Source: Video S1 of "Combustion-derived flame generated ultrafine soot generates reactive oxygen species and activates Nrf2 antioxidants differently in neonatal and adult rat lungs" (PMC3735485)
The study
The authors make soot-like premixed flame particles (PFP) as a stand-in for vehicle exhaust and test whether they cause oxidative stress in rat lung, using chemical assays, cultured cells, lung pieces kept alive outside the body, and inhalation by newborn and adult rats.

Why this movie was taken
It belongs to the lung-piece experiment. The right cranial lobe of an adult male Sprague Dawley rat was filled with agarose and cut open to expose the main axial airway. PFP in PBS, or PBS alone, was pipetted onto the airway lumen. The file is captioned as the PBS (vehicle) control; nothing in the frames confirms the treatment. CellROX Deep Red, a cell-permeable dye that fluoresces when oxidised by reactive oxygen species, was added; it is presumably the red signal. The paper does not say what the green is. Continuous confocal imaging began after about 1 h of treatment and washing. The printed clock runs from 0 to about 4 h 32 min, averaging about 3.5 min per frame. Scale bar 250 µm.

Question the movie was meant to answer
Does CellROX signal change over time in an airway lobe given only vehicle, and if so, where?

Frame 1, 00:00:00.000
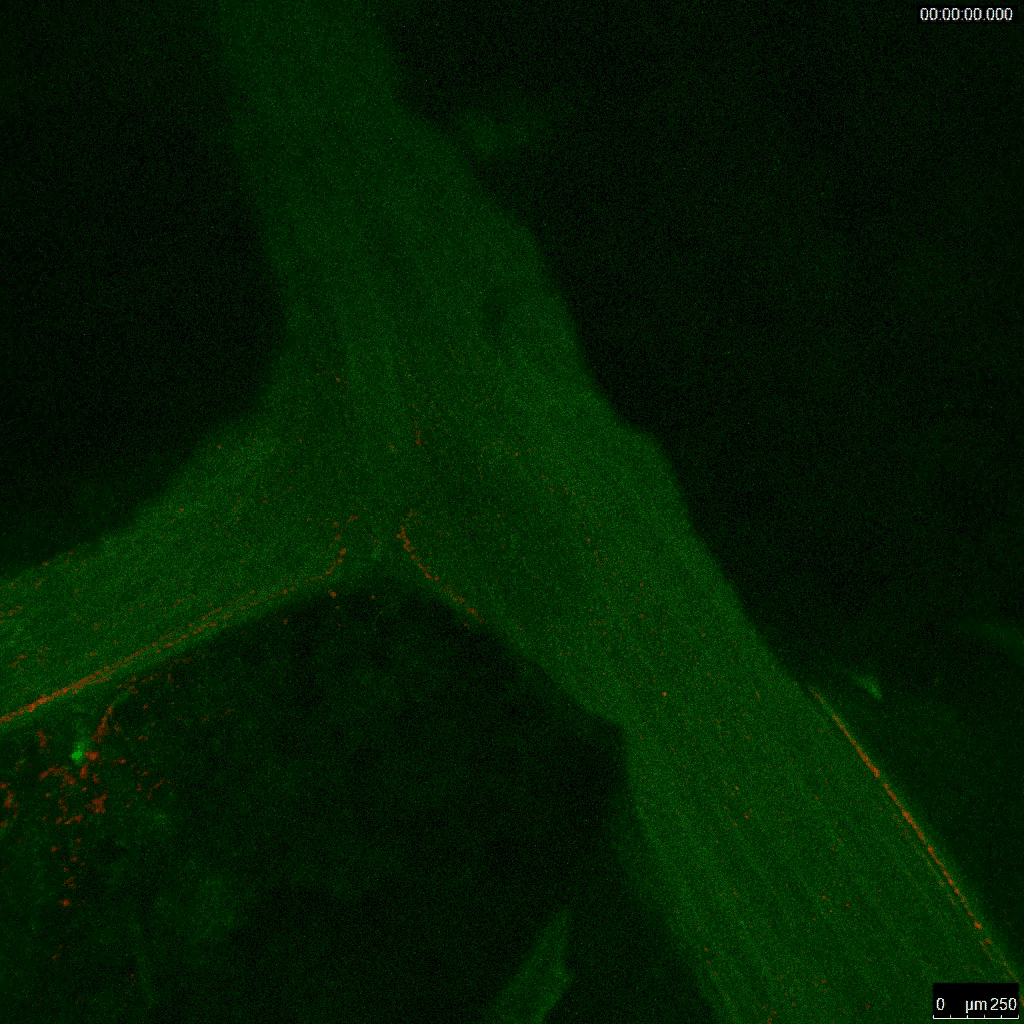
The system is a conducting airway of an adult rat lung, kept alive outside the body and split open where the main airway, several hundred micrometres wide, gives off a narrower branch. In life, ciliated and secretory cells line such airways over a wall of smooth muscle and elastic fibres, and the surrounding alveoli exchange gas. These cells constantly make reactive oxygen species, mainly in mitochondria and through NADPH oxidases, and antioxidants such as glutathione hold them in check. CellROX reports that balance, brightening when oxidised, so a vehicle-treated lobe should show how much oxidation comes from slicing, culture and imaging alone.

After about an hour of treatment and washing, most of the airway has little CellROX signal. It is concentrated in thin lines along one margin of each branch, in short strands at the carina (the ridge between them), and in a patch of neighbouring parenchyma; only sparse specks dot the rest. The lines are probably epithelium caught edge-on by the optical section, so focus may shape this pattern as much as oxidation. The parenchymal patch could be cut-damaged cells or macrophages. The unidentified second signal fills the airway wall with faint lengthwise streaks, perhaps matrix or cell autofluorescence, and mainly serves to outline the anatomy.

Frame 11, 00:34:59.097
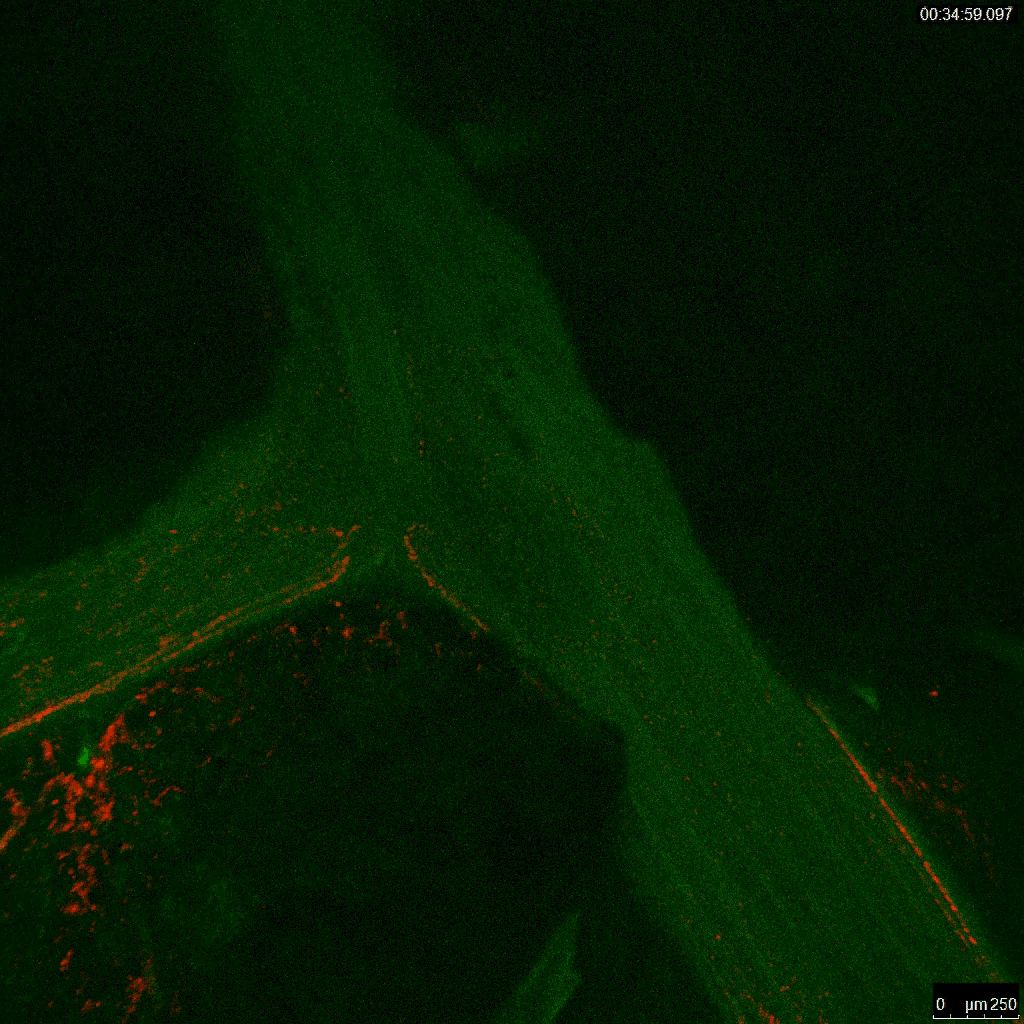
Even with vehicle alone, the lobe accumulates oxidised CellROX, and it does so unevenly. The sites lit at the start strengthen together: within 7 minutes the parenchymal patch beside the side branch and the epithelial line along the lower far margin have both more than doubled, and the patch keeps filling in around the same clusters. Cells already oxidising the dye are therefore probably continuing to do so rather than new ones migrating in. The lines along the side branch and carina become brighter and more continuous, specks multiply across the side-branch wall, and tissue just beneath the carina lights up. By about 17 minutes a weaker patch appears outside the main airway's far margin, and from about 28–31 minutes a barely detectable blur appears on each side of the upper main airway. Most of the main airway wall stays sparsely labelled.

Oxidised dye persists, so steady basal ROS production could raise the signal without any worsening stress. Cut injury, reoxygenation or laser exposure may add to it, as could continued dye entry. The lobe also shifts by 20–30 µm in the first 17 minutes, so some early gain may be tissue settling into the optical section, though a uniform illumination effect alone would not explain such local gains.

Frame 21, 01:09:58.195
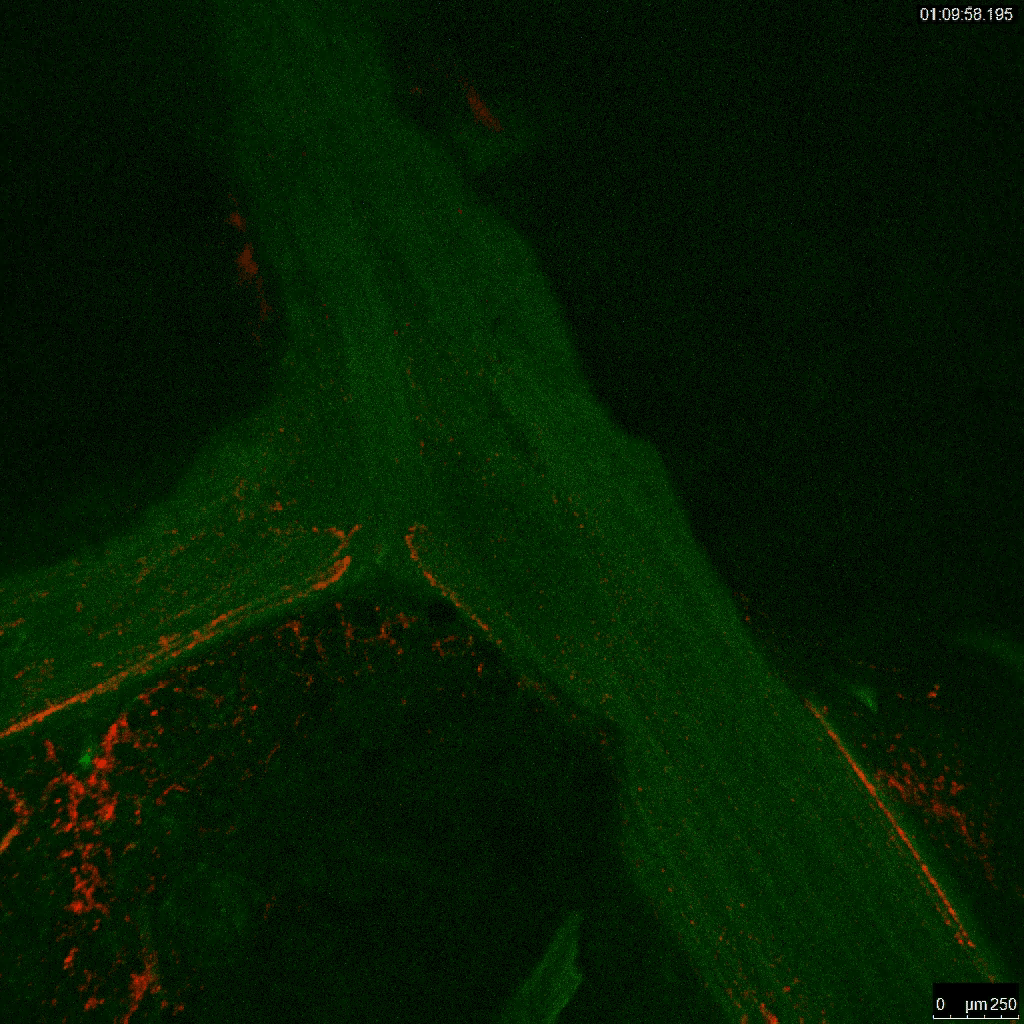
Oxidised CellROX is now building up mainly in tissue outside the airway wall, while most sites that lit first have slowed sharply. The parenchymal patch by the side branch keeps the same clusters and gains only about a fifth, and the lines along the side branch and lower far margin change little; the carina lines still thicken and brighten by about a quarter. Dye oxidation in the slowing sites may now be nearly balanced by bleaching or loss, or limited by remaining dye, so slowing need not mean that ROS production has stopped.

The patch outside the main airway's far margin grows denser, roughly tripling in signal, and labelled cells beneath the carina extend along the main branch. The two sites flanking the upper main airway, barely detectable half an hour ago, become obvious by about 45 minutes and keep strengthening. Their gradual brightening in place argues against cells arriving, and fits slow dye penetration or delayed oxidation in peribronchial or alveolar tissue. Their blurred look suggests they lie off the focal plane, so a small depth shift could contribute. The main airway wall remains sparsely labelled, so vehicle-lobe oxidation is still patchy.

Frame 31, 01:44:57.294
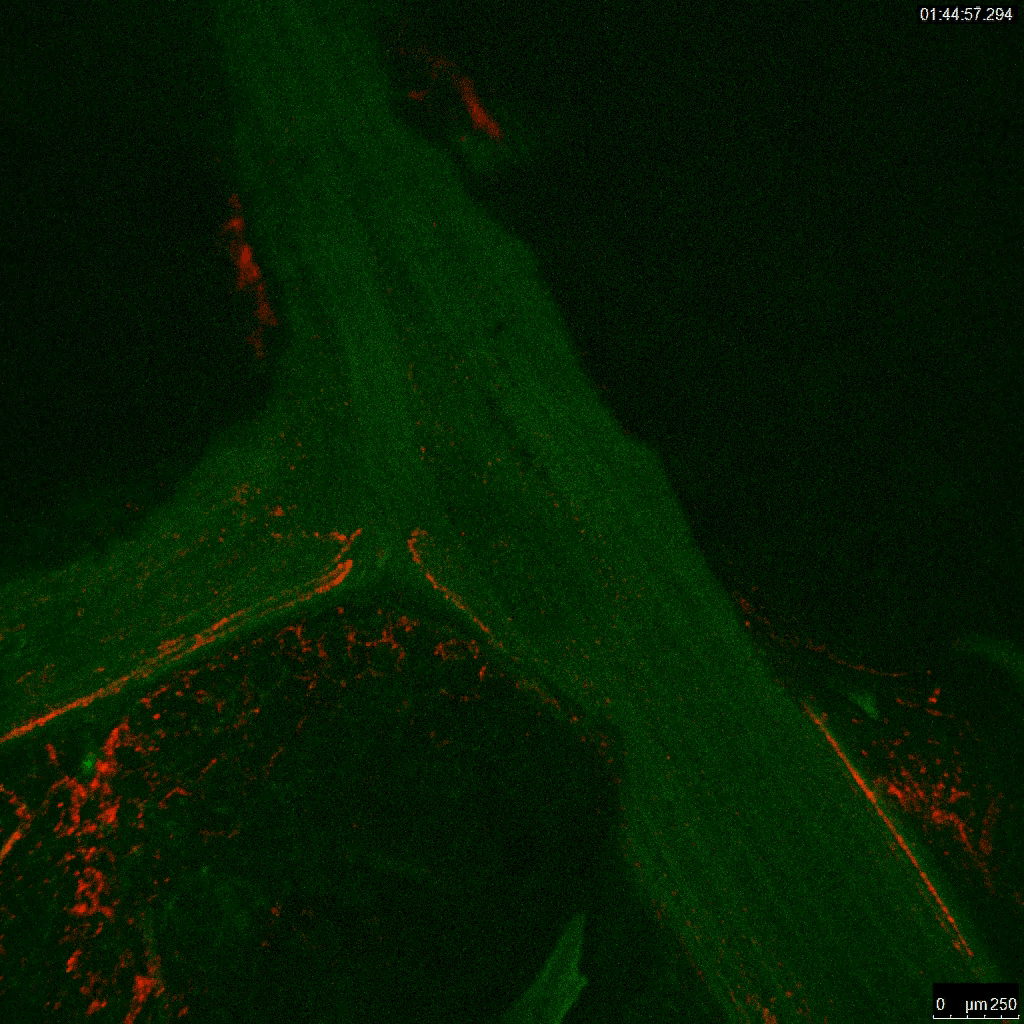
Oxidised CellROX continues to build up outside the airway wall, mostly by extending sites that were already labelled. Both strips flanking the upper main airway brighten and lengthen gradually, one becoming a nearly continuous band along the wall. This fits more cells in the same peribronchial or alveolar tissue crossing the detection threshold, though dye reaching deeper tissue would look similar. Outside the far margin, the patch gains signal, and a thin trail of labelled tissue becomes clear by about 1 h 35 min, running outward from the airway edge. It could be a septum or the sheath of a small vessel.

Beneath the carina, labelled strands now form short arcs, probably alveolar walls. The carina lines still gain about a fifth, but the side-branch line nearly levels and the lower far-margin line peaks near 1 h 30 min, while specks across the side-branch wall thin out by about a quarter. Loss there alongside gain in parenchyma argues against a uniform rise in oxidation. Local bleaching or dye loss could explain it, but the lobe also shifts by roughly 10 µm between 1 h 38 min and 1 h 45 min and fine strands of the second signal sharpen in the parenchyma. Some of the gain may therefore be tissue entering the section rather than new oxidation.

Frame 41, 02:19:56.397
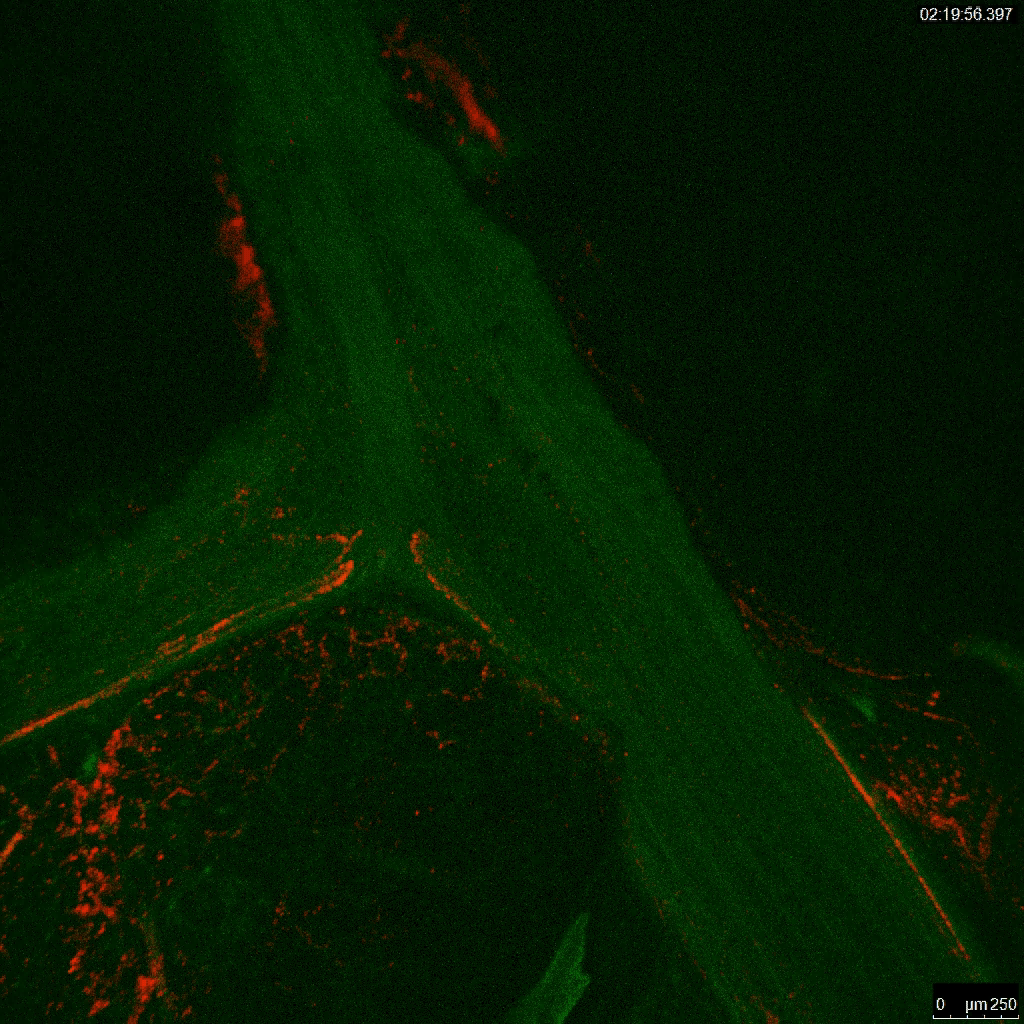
Oxidised CellROX now appears along a stretch of the main airway's far margin that had almost none. Scattered specks emerge just outside the wall by about 2 h 02 min and multiply slowly, partly bridging the gap between the upper strip and the outward trail. The trail becomes more continuous, and the upper strip on that side extends into a curved band. Such alignment suggests labelling follows connective tissue or alveoli attached to the airway, perhaps as dye reaches deeper cells or their oxidation crosses the detection threshold. It gives no clear sign of damage spreading from cell to cell.

Beneath the carina, a few isolated cells or wall fragments also become labelled farther into the parenchyma, including a small cluster well away from the airway. The carina lines still gain, but the lines along the side branch and lower far margin have begun to lose signal, by about a tenth. In the same interval the unlabelled framework of the parenchyma, seen in the second signal, comes into sharper view. Tissue slowly rising or settling through the section could therefore both reveal new sites and dim old ones, so the new labelling is not proof of new oxidation. The wall itself remains sparsely labelled.

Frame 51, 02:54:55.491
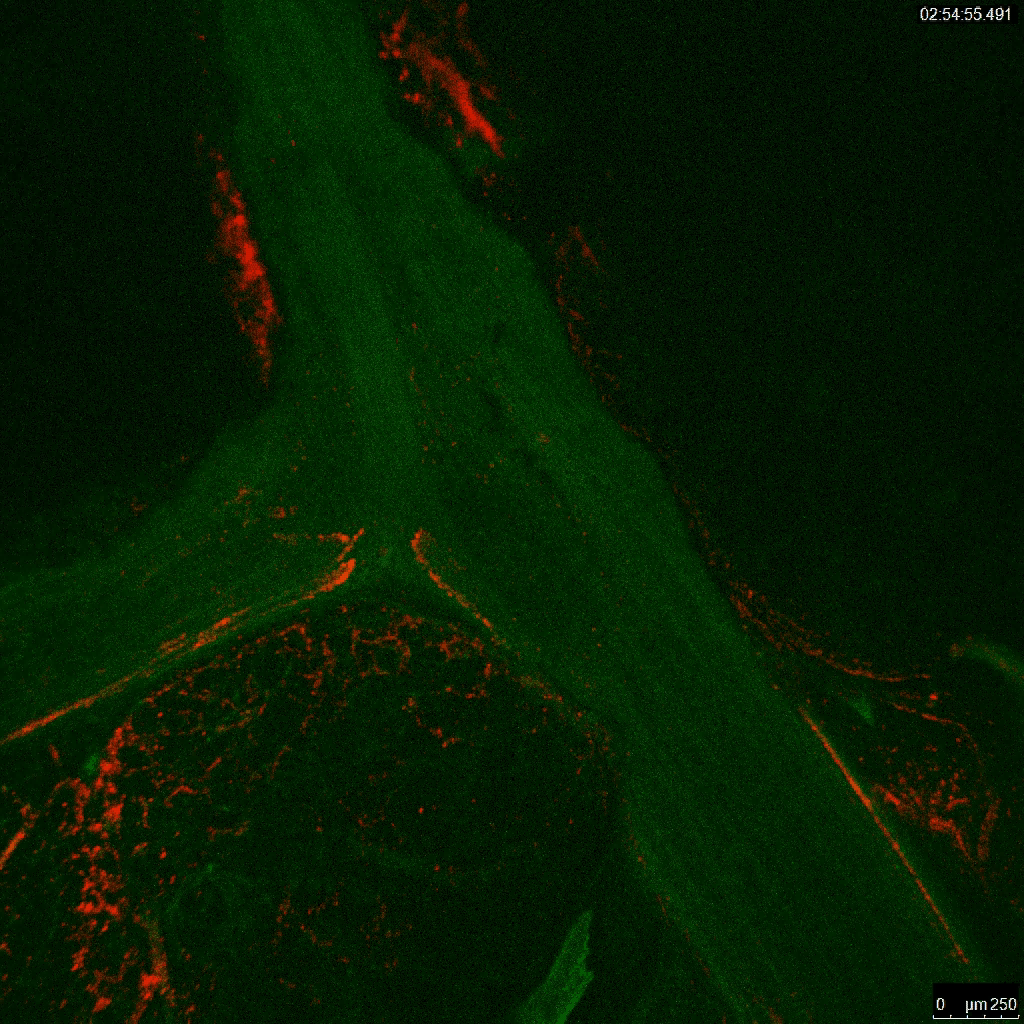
The parenchyma attached to the main airway keeps accumulating oxidised CellROX, and along the far margin the scattered specks are resolving into tissue structure. They join into a thin strand hugging the wall, and an angled, loop-like outline just outside it goes from barely visible to distinct between about 2 h 37 min and 2 h 48 min. This shape suggests alveolar walls anchored to the airway sheath, whose cells are labelled in place. The strips flanking the upper airway gain fine side branches, the outward trail thickens into parallel strands, and labelling spreads deeper beneath the carina, where separate clusters now sit well away from the airway.

The oldest parenchymal clusters hold steady, but the epithelial line on the lower far margin loses about a fifth of its signal, the side-branch line somewhat less, and the side-branch wall keeps few specks. The second signal in the lower airway wall weakens too while parenchymal strands sharpen, which suggests the section is leaving the wall below the carina and entering tissue around it; bleaching could add to the loss. The main airway's exposed wall stays sparsely labelled, perhaps because its cells buffer oxidants better, hold less dye or lie out of focus. Late gains outside the airway therefore still fit slow dye delivery, basal oxidation, mounting culture stress or tissue entering view.

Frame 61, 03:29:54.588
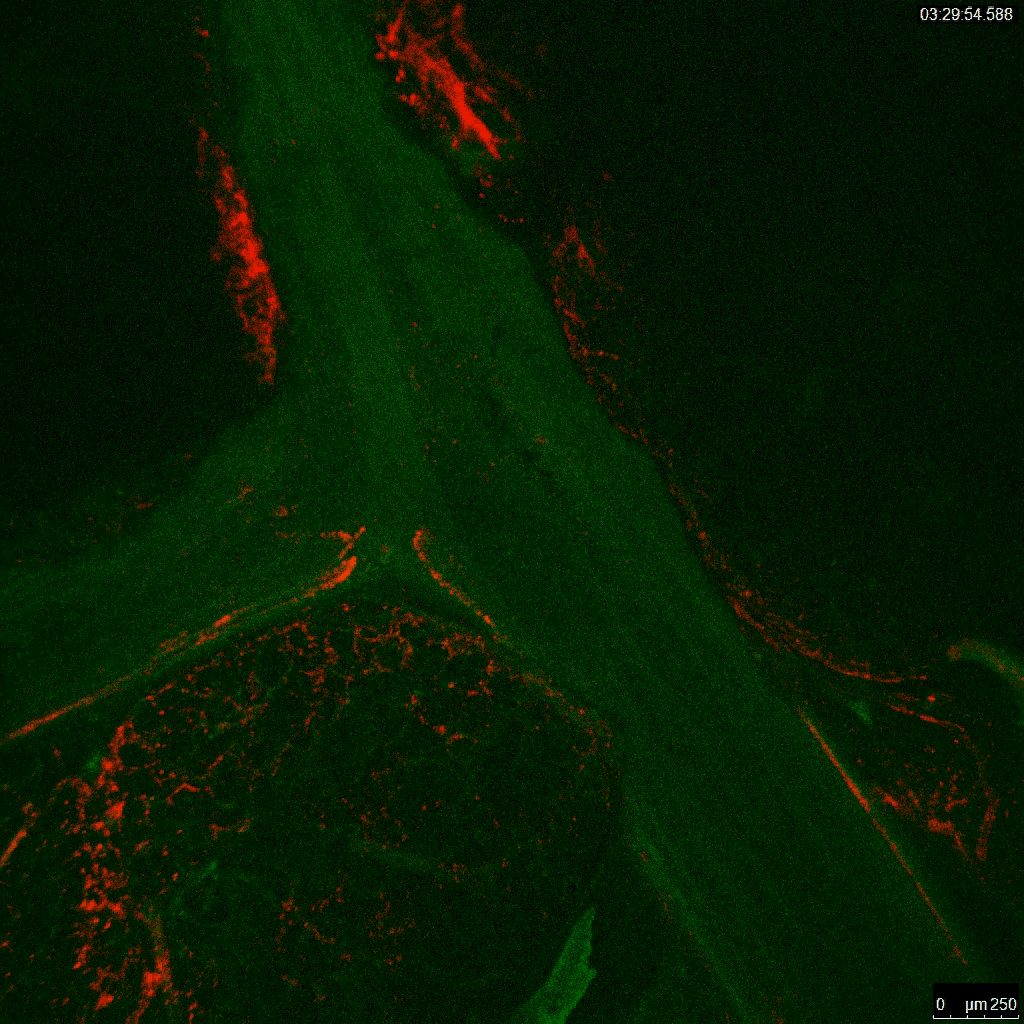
The tissue attached to the main airway keeps accumulating oxidised CellROX, while several sites that labelled first are now clearly losing it. The loop-like outline beyond the far margin roughly doubles in signal and sends out short side strands by about 3 h 12–3 h 19 min. Below it, the scattered specks now nearly join the outward trail, tracing a broken line of labelled tissue along the airway sheath. Both upper strips also brighten and extend, and dark gaps within the one on the carina side give it a meshwork look, probably alveolar walls around agarose- or fluid-filled spaces.

The epithelial line along the lower far margin loses nearly half its signal in 35 minutes, the older patch outside it more than a quarter and the side-branch line about a fifth, whereas the carina lines barely change. Late dye delivery or oxidation in some cells, with bleaching or dye loss in others, could explain this split. A tilting section would as well: the lower wall's second signal keeps weakening, one edge of the lower main branch sharpens, and the once-blurred upper strips resolve. The exposed wall shows no general rise.

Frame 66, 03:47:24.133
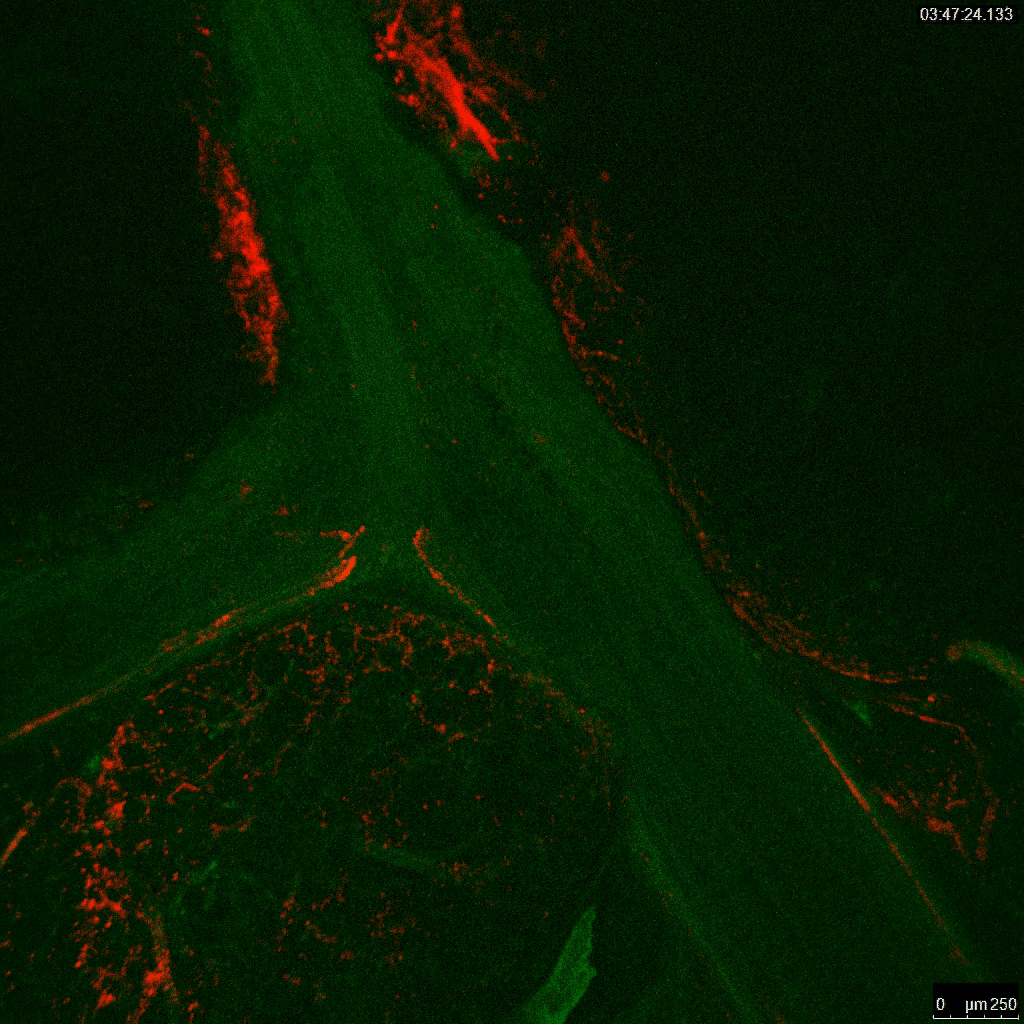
CellROX signal is still rising briskly in the tissue beside the upper main airway, with no sign of levelling off. In 17 minutes the far-margin strip gains about a fifth, the carina-side strip about an eighth and the loop-like outline about a third, at least as fast as or close to their pace over the previous half hour. In the strips, already labelled tissue takes up most of the gain; around the loop, much of it comes from faint new side strands. A spot beyond the loop, weak before, becomes distinct without moving, so it is probably a resident cell or wall fragment crossing the detection threshold or coming into focus.

The carina lines and the strands beneath them keep their pattern, but the lower far-margin line loses about a third, the patch outside it a quarter and the side-branch line a sixth, with the oldest parenchymal clusters starting to decline as well. Bleaching or dye loss would predict this, as would the lower airway slipping out of the section. One speck on the exposed upper wall strengthens, but the wall shows no general rise. Any steadiness in the lobe as a whole is therefore gains in one place offsetting losses in another.

